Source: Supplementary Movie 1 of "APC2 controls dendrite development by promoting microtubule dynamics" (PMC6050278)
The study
The authors use cultured rat hippocampal neurons to test what APC2, a brain-specific relative of the tumour suppressor APC, does for microtubules and dendrites. They lower APC2 with an shRNA and compare with control shRNA.

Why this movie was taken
It is part of the test of how the dendritic microtubule network behaves as a whole. Neurons were transfected at day 11-12 in culture and imaged live at day 15-16 on a spinning-disk microscope. RFP-tubulin labels microtubules generally; photoactivatable GFP-tubulin is dark until a 405 nm laser switches it on in a 5-10 µm stretch of proximal dendrite. Left column: control shRNA; right column: APC2 shRNA. Rows, top to bottom: RFP-tubulin (inverted grey), PA-GFP-tubulin (inverted grey), surface plot of the PA-GFP-tubulin signal (height is intensity; the arrow marks the direction of the cell body), and merge (RFP red, GFP green). One frame every 30 min, printed clock 00:00 to 05:30 h. A scale bar is drawn; its length is not stated for the movie.

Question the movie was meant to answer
What happens over hours to a marked stretch of tubulin in a dendrite, and does it differ when APC2 is reduced?

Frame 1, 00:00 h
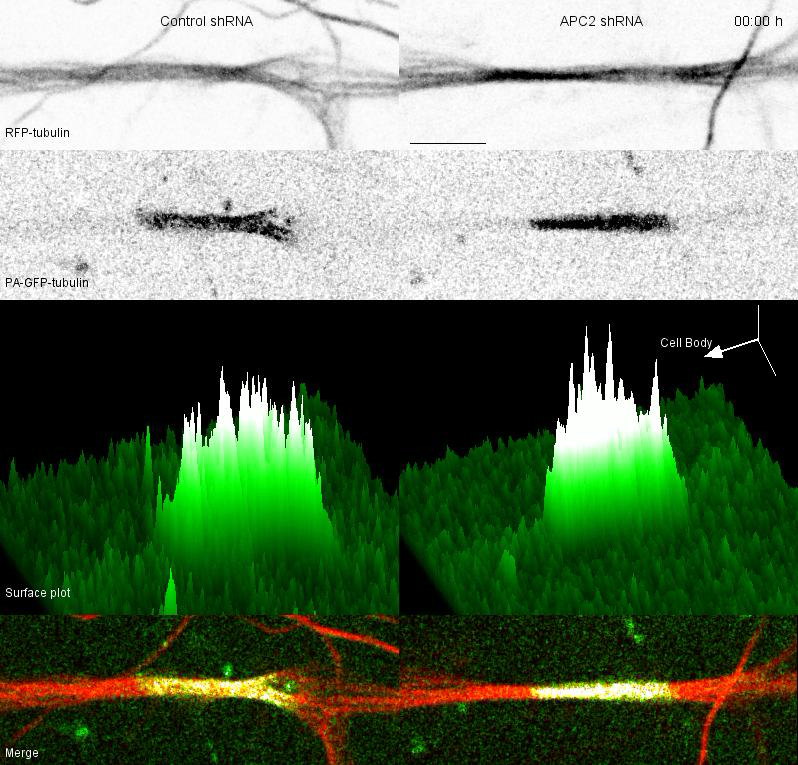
Each dendrite is built around bundled microtubules, polymers of tubulin that carry transport and support the branch. In mammalian dendrites these are known to be of mixed polarity: stable microtubules point largely minus-end-out, and more dynamic ones largely plus-end-out. Two processes can change the network over hours. Individual microtubules grow and shrink, exchanging subunits with a soluble pool, and motors may slide whole microtubules along the shaft. Photoactivation marks one cohort of tubulin, so turnover should make it fade, while sliding should shift or spread it along the dendrite. APC2 could influence either by acting on microtubule ends, stability or motor-driven movement; the movie is set up to tell these apart.

At the start, RFP-tubulin shows bundles continuing through and beyond the marked stretch in both neurons, and in the control they diverge into a branch at its far end from the cell body. The PA-GFP-tubulin forms a compact block with fairly sharp ends, as expected if most of it sits in polymer, because free dimers would diffuse away quickly. The APC2-depleted dendrite starts with denser RFP-tubulin and higher PA-GFP peaks, but one cell each, with different expression and geometry, cannot make that an APC2 effect. Each patch is best judged against its own starting position, width and intensity.

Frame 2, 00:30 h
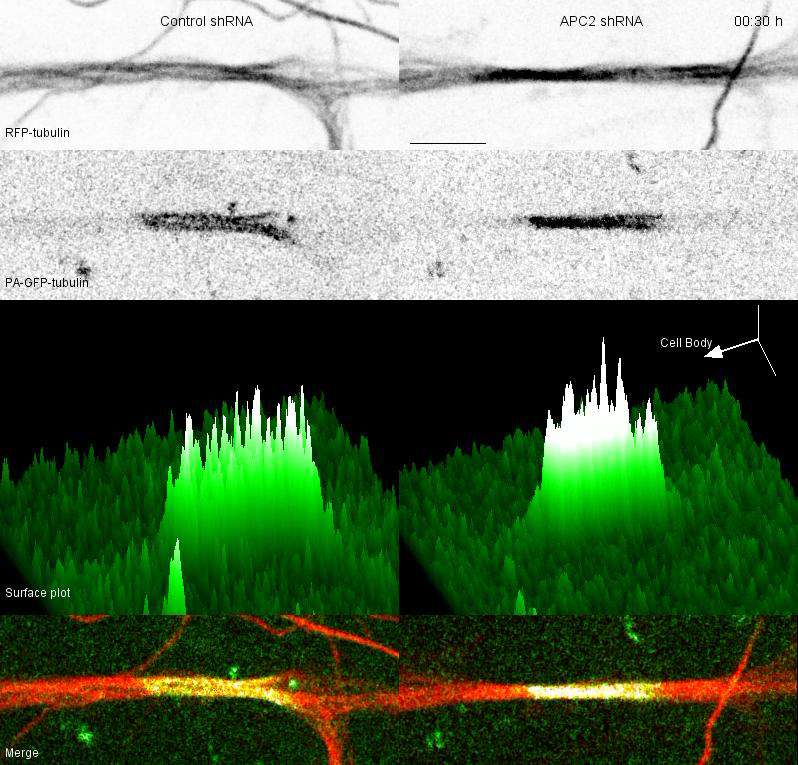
Most of the marked tubulin stays in polymer in both dendrites, so much of it is probably held in long-lived microtubules, since free dimers would have dispersed within minutes. In the control, the PA-GFP-tubulin patch loses about a fifth of its signal but keeps the same ends, and it now resolves into strands that follow the microtubule bundles into the fork. That fits partial subunit exchange without net displacement, although bleaching could add to the fading.

The APC2-depleted dendrite has already begun to move its cohort toward the cell body. Both ends of the PA-GFP-tubulin patch shift that way by about a fifteenth of its length, and the dense core shifts with them, so the patch keeps its length. Its signal also falls by about a sixth. The neurite crossing this dendrite shifts slightly the other way, and the dense RFP-tubulin stretch does not follow, which argues against stage drift or dragging of the whole shaft. Uneven turnover would change one end or the length, so motors are probably starting to slide microtubules. The step is still small beside the patch, and one interval cannot show whether it continues.

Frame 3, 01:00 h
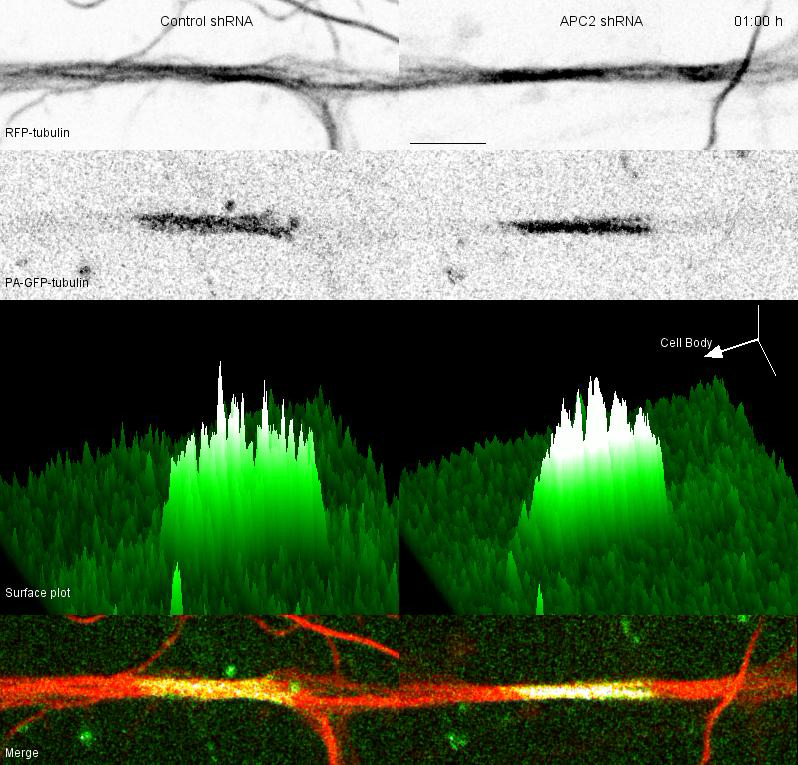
The APC2-depleted dendrite keeps moving its marked microtubules toward the cell body, which strengthens the sliding interpretation. Both ends of the PA-GFP-tubulin cohort shift that way by roughly a tenth of its length, and the leading end becomes more tapered while the trailing end stays steeper. Turnover at the far end alone would not advance the near end, and local reuse of released subunits should spread both ways. The taper suggests that some microtubules travel ahead of others, probably driven by motors, though no motor is labelled. The dense RFP-tubulin stretch occupies nearly the same part of the shaft as before and the crossing neurite stays put, which argues against stretching or drift of the whole dendrite.

In the control, the patch stays centred and does not fade further. Its strands draw closer together as the RFP-tubulin bundles rearrange near the fork. RFP-tubulin brightens by over a third along this dendrite, while neighbouring thin neurites change much less. More labelled tubulin is therefore probably entering this neuron's network, although better focus could contribute, and the marked cohort still does not move.

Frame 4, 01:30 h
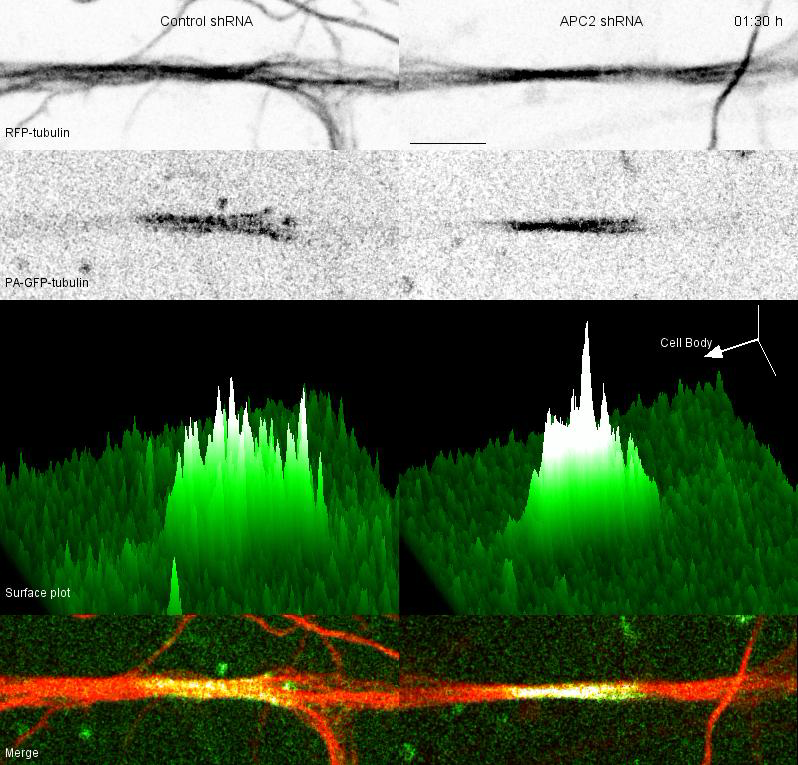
The APC2-depleted dendrite carries its marked microtubules toward the cell body for a third interval, so repeated transport now fits better than a one-off shift. Both ends of the PA-GFP-tubulin cohort advance by a little under a tenth of its length, while the crossing neurite stays put. The leading end feathers out further. The front half is narrow and dense while the rear half is spread across more of the shaft's width, so its signal looks paler there although its total is no smaller. The front microtubules are therefore probably packed into a tighter bundle, rather than the rear having lost more polymer. RFP-tubulin around the cohort shows no clear lengthwise shift of its own.

The control keeps its patch in place and loses roughly a sixth of its signal. Its far strands separate again as the RFP-tubulin bundles splay near the fork, so their earlier convergence was reversible sideways rearrangement, without net travel along the dendrite. RFP-tubulin brightens again along the shaft.

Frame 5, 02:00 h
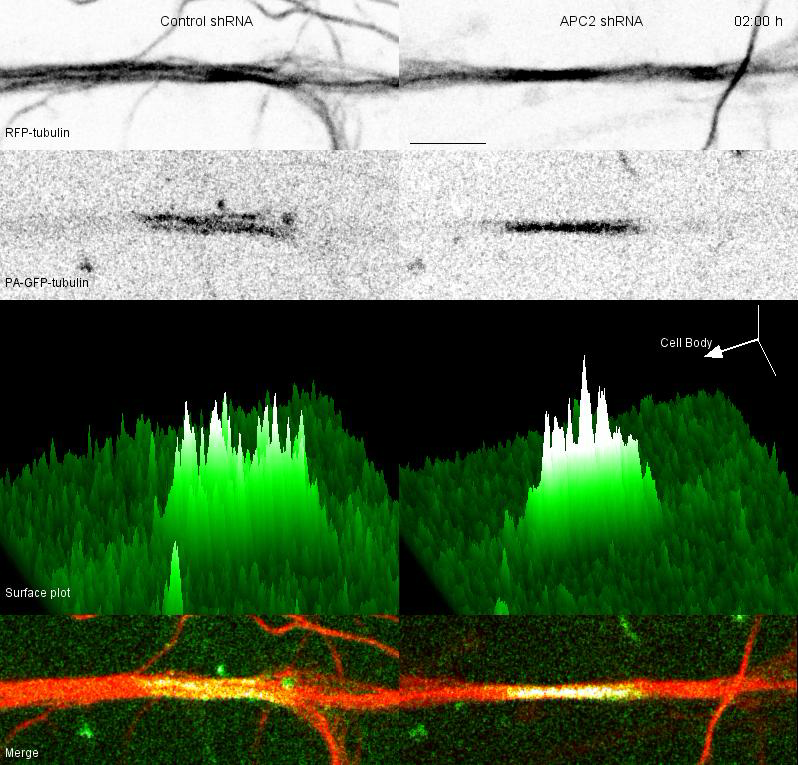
The APC2-depleted dendrite pauses its net microtubule movement over this half hour. Both ends of the PA-GFP-tubulin cohort stay almost where they were, shifting by no more than a fortieth of its length. Transport is therefore interrupted, and motors may have stalled, or opposing forces and crosslinks may be balancing them. Sideways rearrangement continues: the broad rear strands draw in, the whole cohort narrows by about a quarter, and it becomes almost as dense in its rear half as in its front. The RFP-tubulin shaft does not narrow with it, so the marked polymer now fills only part of the bundle. Marked microtubules may be packing together, or labile ones at the edges may be disassembling; total signal falls only slightly.

The control again keeps its cohort in place, with only slight loss of signal. Its marked microtubules now resolve into two roughly parallel strands along much of the patch, as the RFP-tubulin bundles separate on the cell-body side and pack together near the fork. Bundles are thus still rearranging sideways while the long-lived polymer in them stays put lengthwise.

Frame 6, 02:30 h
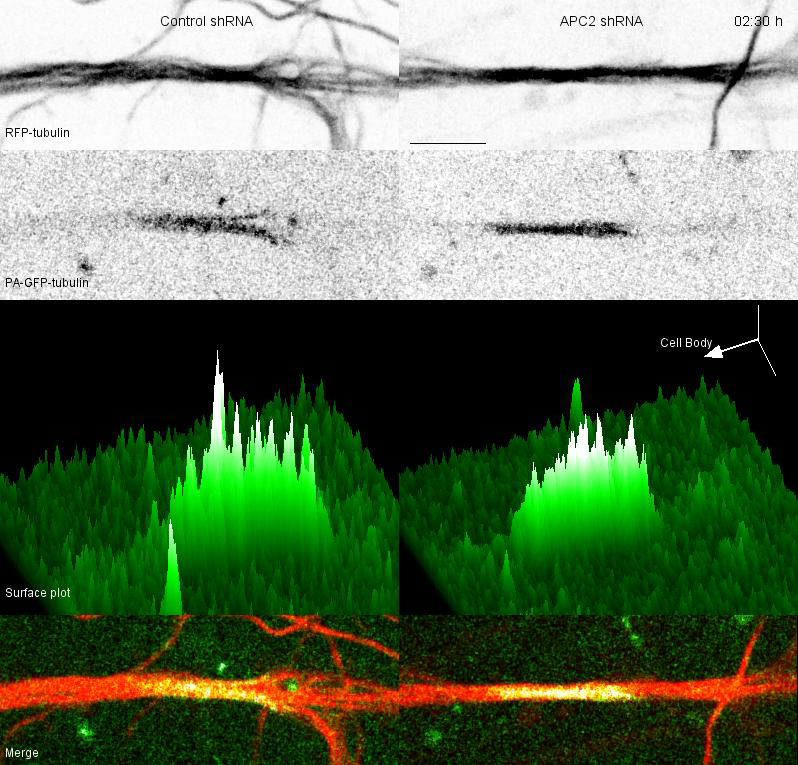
The APC2-depleted dendrite resumes moving its marked microtubules toward the cell body, so the last interval was a pause rather than the end of transport. Both ends of the PA-GFP-tubulin cohort advance by about a fifteenth of its length, while the crossing neurite stays put. The cohort therefore keeps its length, as expected if motors move most of the marked microtubules together. Its front slopes again, so a few probably run ahead of the rest. RFP-tubulin becomes more evenly dense along the shaft, so bundles outside the marked stretch may be redistributing too.

The control still holds its cohort in place, but the marked strands splay at the fork. There RFP-tubulin bundles part around a small gap containing a bright PA-GFP-channel spot. The spot is probably an organelle or autofluorescent body, rather than polymer, that the microtubules skirt sideways. A very faint tail of signal also appears just on the cell-body side of the patch, barely above the shaft background. A little marked polymer may be spreading that way, or released subunits may be re-entering microtubules there.

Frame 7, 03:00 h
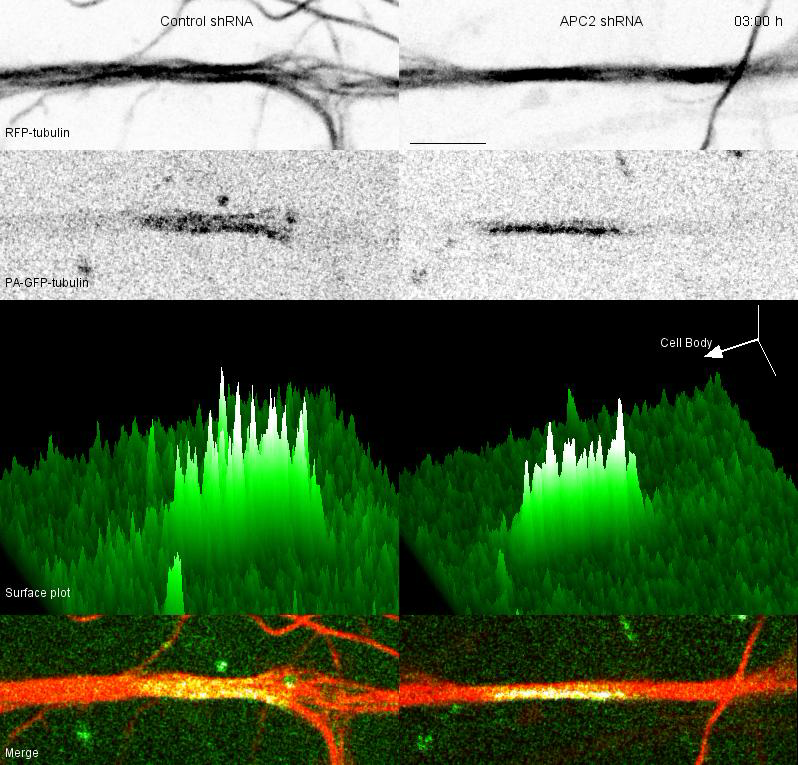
The APC2-depleted dendrite advances its marked microtubules again, with front and rear moving together. Both ends of the PA-GFP-tubulin cohort shift toward the cell body by about a fifteenth of its length. The crossing neurite moves a smaller distance the same way, so part of this step may be local shift of the field or dendrite. The cohort keeps its length, so loss of subunits at one end cannot explain the movement. The marked polymer remains a narrow line along one side of the RFP-tubulin shaft, so only part of the bundle appears to carry it. RFP-tubulin again separates into denser stretches on either side of a paler zone behind the cohort, so the evenness seen at 02:30 h was temporary.

The control keeps its cohort in place, with two clearer strands along much of its length as RFP-tubulin bundles separate sideways. The gap around the spot at the fork becomes less distinct, so the bundles' detour there was also changeable.

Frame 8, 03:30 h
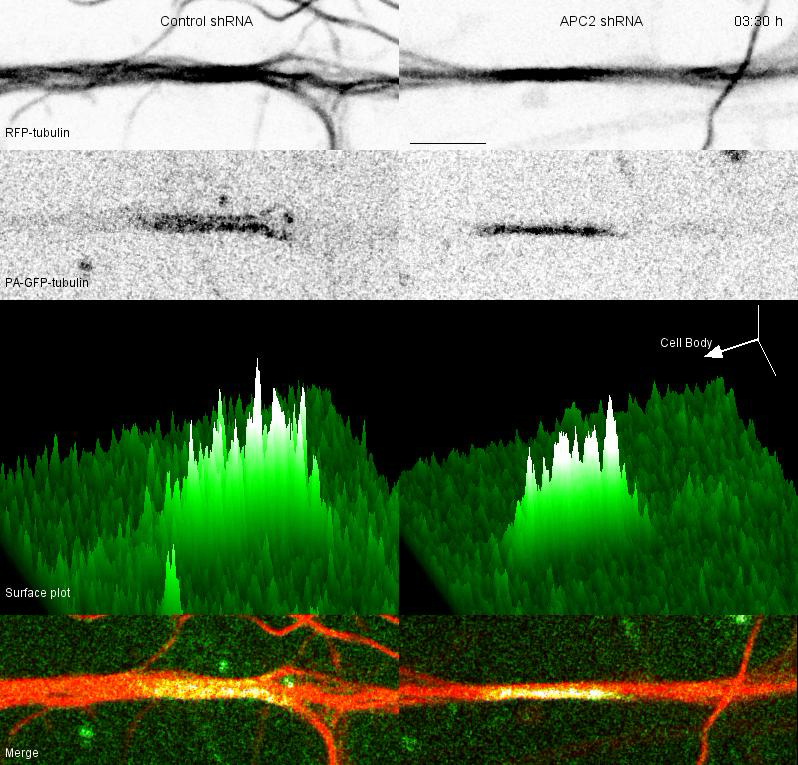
The APC2-depleted dendrite moves its marked microtubules toward the cell body again, with the rear travelling further than the front. The trailing end of the PA-GFP-tubulin cohort advances by a little under a tenth of its length and the leading end by about a thirtieth, so the cohort shortens slightly while its dense middle also moves that way. Total marked signal falls by roughly a seventh. Rear microtubules closing up on the front would fit, with subunit loss at the rear probably contributing, but loss alone would not advance the middle and front. The dense RFP-tubulin around the cohort does not clearly shift with it and the crossing neurite barely moves, which argues against the whole shaft being dragged. Near that crossing, RFP-tubulin thins and separates into strands, so unmarked bundles are also rearranging.

The control keeps its cohort in place, with no further fading. At the fork, marked strands again part around the bright spot as the RFP-tubulin bundles open there, so the detour seen at 02:30 h recurs as sideways rearrangement, without net transport.

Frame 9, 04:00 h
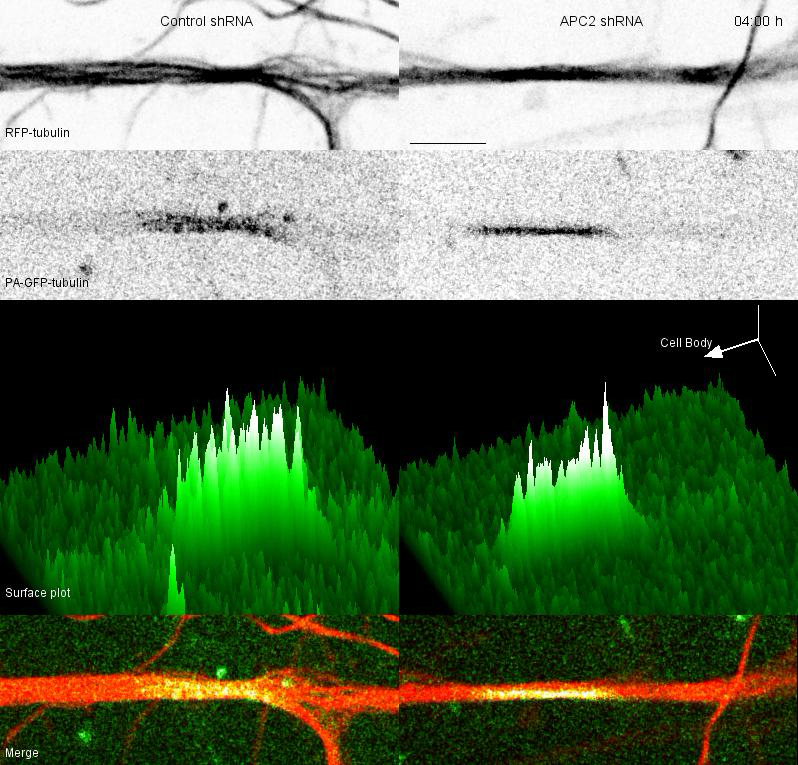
The APC2-depleted dendrite moves its marked microtubules only slightly this time. The leading end of the PA-GFP-tubulin cohort advances toward the cell body by about a twenty-fifth of its length and the trailing end hardly shifts. Its signal drops again by about a tenth. A few microtubules probably slide ahead while most of the cohort holds, so front and rear are not rigidly linked. Stalled motors, or crosslinks and opposing forces that resist them, could explain the small step. The crossing neurite again stays put. RFP-tubulin evens out around the cohort but gathers into a denser stretch beside the crossing, so unmarked bundles keep redistributing too.

The control holds both ends of its cohort in place as it fades slightly and becomes patchier, consistent with slow subunit exchange plus bleaching. RFP-tubulin bundles separate on the cell-body side and the gap at the fork closes up, another sideways rearrangement without lengthwise transport.

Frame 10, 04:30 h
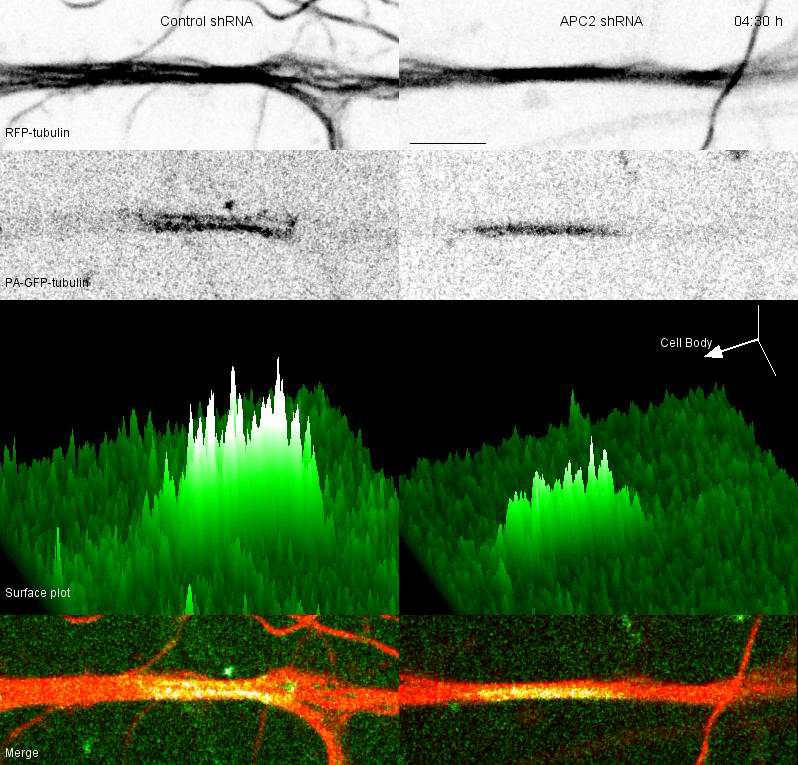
The APC2-depleted dendrite pauses the net movement of its marked microtubules, and its polymer spreads sideways. The leading end of the PA-GFP-tubulin cohort stays almost where it was, and the faint trailing end reaches slightly back, away from the cell body. The peaks drop along most of the cohort, and the tall rear one is largely lost, but the cohort also becomes a little wider and its total signal does not fall. Loosening of the marked strands within the shaft, a small focus change, or both would lower the peaks this way, so the drop is not evidence of polymer loss here. RFP-tubulin stays dense around the cohort.

The control keeps its cohort in place, and its marked microtubules again resolve into two strands, the denser one curving toward the fork as RFP-tubulin bundles splay there. Its signal is no weaker than at 04:00 h and is more continuous. Marked polymer cannot regain lost fluorescence, so the patchiness I attributed to exchange and bleaching was probably partly focus or noise.

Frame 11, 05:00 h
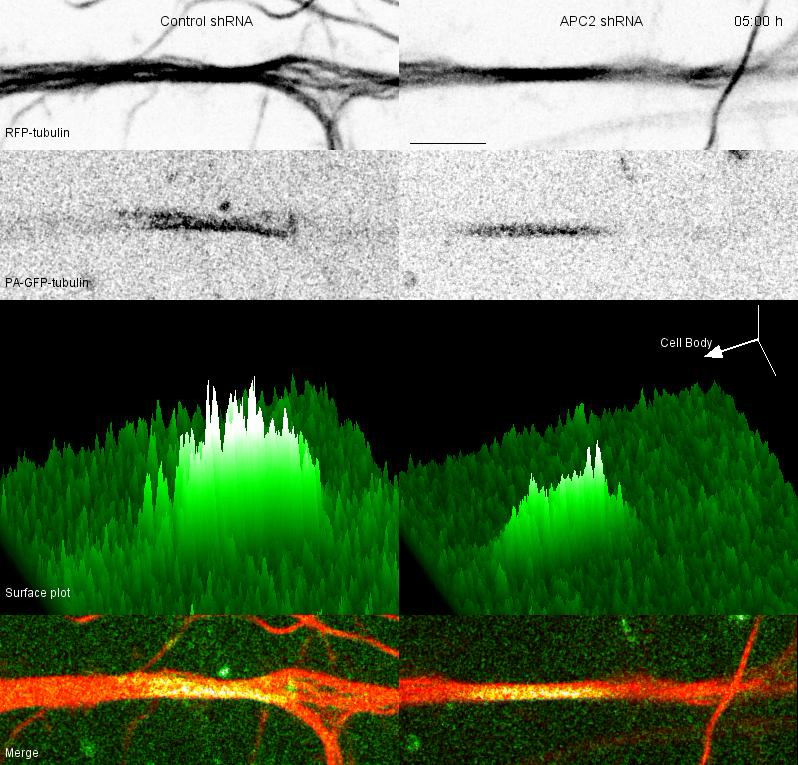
The APC2-depleted dendrite brings the rear of its marked microtubules toward the cell body while the front moves little. The trailing end of the PA-GFP-tubulin cohort advances by a little under a tenth of its length, so the cohort shortens and its two tallest peaks now sit near the rear. Lagging microtubules catching up would fit, though subunit loss at the faint rear could look similar, and total signal does fall by about a tenth. The backward reach I noted at 04:30 h did not last, so opposing slides are not needed to explain it. RFP-tubulin thins just behind the cohort and stays dense around it, so wider bundle redistribution or local shaft deformation may contribute.

The control keeps its far end at the fork, while the faint tail of marked polymer on the cell-body side extends slightly further. The half of the patch nearer the cell body is now slightly denser than the half nearer the fork, the reverse of the start. A little sliding, faster turnover near the fork, or reuse of released subunits could produce this, but the cohort as a whole has not travelled. Its RFP-tubulin bundles pack together just before the fork and splay within it, another sideways rearrangement.

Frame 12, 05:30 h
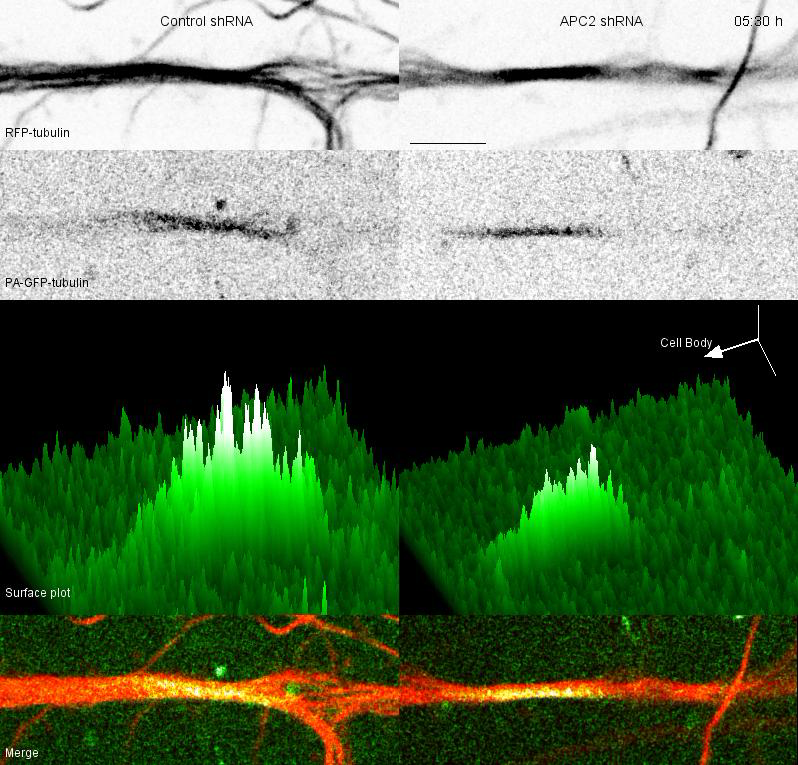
The APC2-depleted dendrite barely moves the main body of its marked microtubules in this interval. Only a faint taper at the leading end of the PA-GFP-tubulin cohort lengthens toward the cell body, by less than a tenth of the cohort's length, while the dense part and the rear hold. A small subset may be sliding ahead, although the taper is close to background. Dense RFP-tubulin and the crossing neurite stay put. Added to earlier steps, the cohort has travelled about half its length in 5.5 h, in one net direction. More than four-fifths of that was covered by 03:30 h, with one pause at 02:00 h, so transport has since slowed to roughly a third of its earlier rate. Its motors may be weaker, or the surviving microtubules may be better anchored, and the movie cannot tell which.

The control keeps its far end anchored at the fork, where bundles again part around the bright spot, but its cell-body side now falls off in a longer, gentler slope. A minority of microtubules may be sliding, or released subunits may be re-entering polymer there, although diffuse signal in the thick shaft contributes. The contrast fits APC2 restraining sliding, but one cell per condition cannot establish it.

